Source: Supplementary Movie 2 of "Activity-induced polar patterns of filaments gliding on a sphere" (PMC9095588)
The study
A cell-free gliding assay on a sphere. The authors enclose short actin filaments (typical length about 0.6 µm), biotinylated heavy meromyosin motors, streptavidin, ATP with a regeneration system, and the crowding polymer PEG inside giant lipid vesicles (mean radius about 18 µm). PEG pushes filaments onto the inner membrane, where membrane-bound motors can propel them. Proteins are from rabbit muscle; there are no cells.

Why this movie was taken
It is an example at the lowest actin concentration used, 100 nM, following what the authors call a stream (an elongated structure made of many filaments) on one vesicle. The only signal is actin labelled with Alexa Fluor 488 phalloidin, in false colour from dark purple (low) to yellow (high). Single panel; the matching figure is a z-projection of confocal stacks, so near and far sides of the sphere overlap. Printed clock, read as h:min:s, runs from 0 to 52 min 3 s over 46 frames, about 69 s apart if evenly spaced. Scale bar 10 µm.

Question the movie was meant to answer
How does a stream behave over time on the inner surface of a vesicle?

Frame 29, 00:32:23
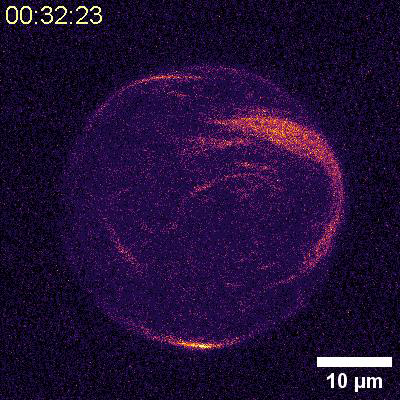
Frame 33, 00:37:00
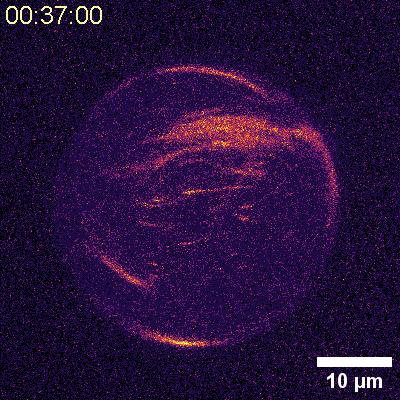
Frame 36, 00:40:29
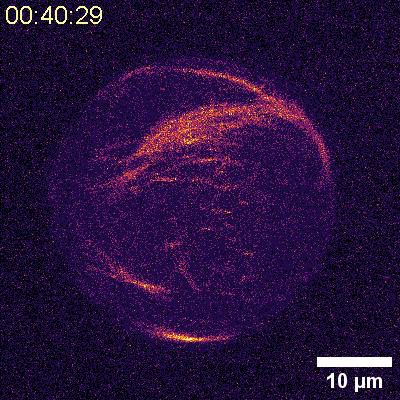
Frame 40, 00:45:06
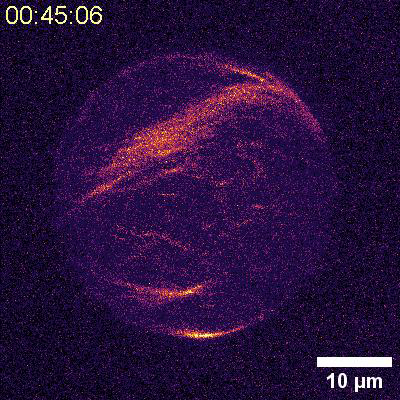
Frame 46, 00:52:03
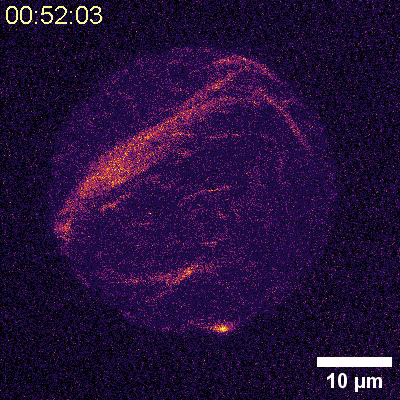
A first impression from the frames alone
The late stream follows a chord that cannot be a great circle, so its filaments must be steered sideways. At 52:03 the body is nearly straight in projection, its two ends lie almost on the rim, and its line misses the vesicle centre by about 8-9 µm on a radius near 19 µm. A great circle seen as a straight line must pass through the centre, and one leaving the rim must return at the opposite point. This stream spans only about 120-130 degrees of rim. If it is one structure on one face, it follows something close to a small circle and turns continuously within the membrane. The first crossing, from the upper-left rim to the lower-right rim, spans nearer 180 degrees and could be almost geodesic. Notes 9 and 13 used sphere curvature to explain turning, and that does not work for this late path. Bending elasticity alone favours geodesics, so steering could come from the opposing arc, membrane flow, the stream's elbow or filament chirality. The cause is a guess.

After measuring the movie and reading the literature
Off-centre actin stream lies near a great circle
A moving stream of actin inside one round vesicle looks like a line that misses the centre, but a great circle seen at an angle fits it to under 1 µm in 12 of 14 frames; a modest departure of 5-22 degrees remains, in opposite directions early and late, and nothing shows that the filaments are steered.

Actin filaments pushed over a sphere should, if nothing deflects them, follow great circles. The first reader saw the late stream cross the vesicle as a line missing the centre by 8-9 µm and concluded that the filaments must be steered sideways.

What cannot be tested comes first. No z-stacks are supplied, and filaments cannot be followed in a projection taken every 69 s. The outline of the stream is seen; the path of its filaments, and any steering force, are not.

The offset is real: 6.9-9.5 µm in frames 33-46 on a radius of 19.1 µm. But only a great circle seen edge-on projects to a line through the centre. A tilted one projects to half an ellipse, whose flatter side lies off-centre. In 12 of 14 frames the best great circle fits the traced ridge to under 0.9 µm, and in 11 of 14 it beats a straight chord.

The reader is nevertheless partly right. A small circle fits better in 14 of 14 frames, and synthetic great circles show no such gain from the extra parameter. The departure is largest in the frame the reader chose: 22 deg of latitude at 52:03, where the great-circle error is 1.24 µm. It survives shifts of centre and radius and a change of smoothing. It is not continuous turning one way: the latitude is positive in frames 33-39 and negative in frames 40-46. At the late upper-right end several strands are visible, so the outline may combine strands with different histories. That is inference. Against it, using the hooked strand instead did not restore a great circle, and the crude body-peak track prefers a small circle while the tip track does not.

Fixed chirality is unlikely because the sign reverses. Lateral steric deflection and a vesicle flattened in z both remain possible. No other movie opened held an isolated stream to trace (0 of 5); the vortex edge in Movie 5 shows the fit can report off-equator paths.

The idea is already in the source paper. It attributes off-equator vortices to lateral contact and PEG, and a reviewer makes the same geodesic-curvature argument, to which the authors reply that they are puzzled too. Fig 3d tracks this stream only to about frame 33, and Fig 4b maps the flow of a 100 nM stream without a geodesic test. What is left as new is a modest, sign-reversing departure in one open stream in one vesicle.

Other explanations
1. Real sideways deflection by lateral steric contact and PEG, the authors' explanation for vortices. For: small circle better in 14 of 14, -17 to -22 deg in frames 41, 45, 46. Against: sign reverses after 7 frames; no cause was tested. About 20%.
2. Vesicle flattened in z, making geodesics project closer to chords. No side view; the outer glucose was prepared 10-20 mOsm/kg higher. It could contribute to the late straightening, but a fixed flattening does not obviously give the early opposite sign (inference). About 8%.
3. Chirality with fixed sign. Against: 7 positive then 7 negative. Rabbit skeletal myosin II on glass gives 0.47 ± 8.8 deg/µm; 20 deg latitude here is about 1.1 deg/µm by my arithmetic, so that comparison alone cannot exclude it. About 3%.
4. Arcs on opposite faces joined by projection: the body moves continuously in from the right rim, so unlikely for it; not excluded for the upper-right strands. Part of the main explanation.
5. Centre, drift or ridge error. Centre refitted per frame; perturbations and a second smoothing leave the signs unchanged. Ridge choice at the fork remains a possible error. About 4%.

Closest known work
PMC9095588 (source, opened, with its peer review): nearest. Same system and the same geodesic and sideways-force argument, for closed vortices; left as new is only a fit to one open stream over 14 frames. PMC12867714 (opened for passages): Chara myosin XI gives chiral curves and rings on flat glass, rabbit skeletal myosin II nearly straight; different motor and surface. PMC12771316 (opened for passages): myosin ID in droplets, restricted to the bottom plane. PMC10646037 (abstract only): filament rotation by myosin IC. Searches found no closer match.

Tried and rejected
Pixel-cloud fits: stream too wide to separate models; for the first crossing, frames 13-21, they gave |latitude| 31-57 deg with little gain, so 'first crossing almost geodesic' is neither shown nor refuted. My first draft said the small circle was clearly better only in frames 41, 45 and 46; the rerun on all 14 frames shows it is better in every frame, and the claim was narrowed. First vortex control mixed edge and rim and was redone. Tip and body-peak tracks disagree, and their median speed, 24 nm/s, is below the paper's 40-50. Fixed-sign turning rejected for this stream.

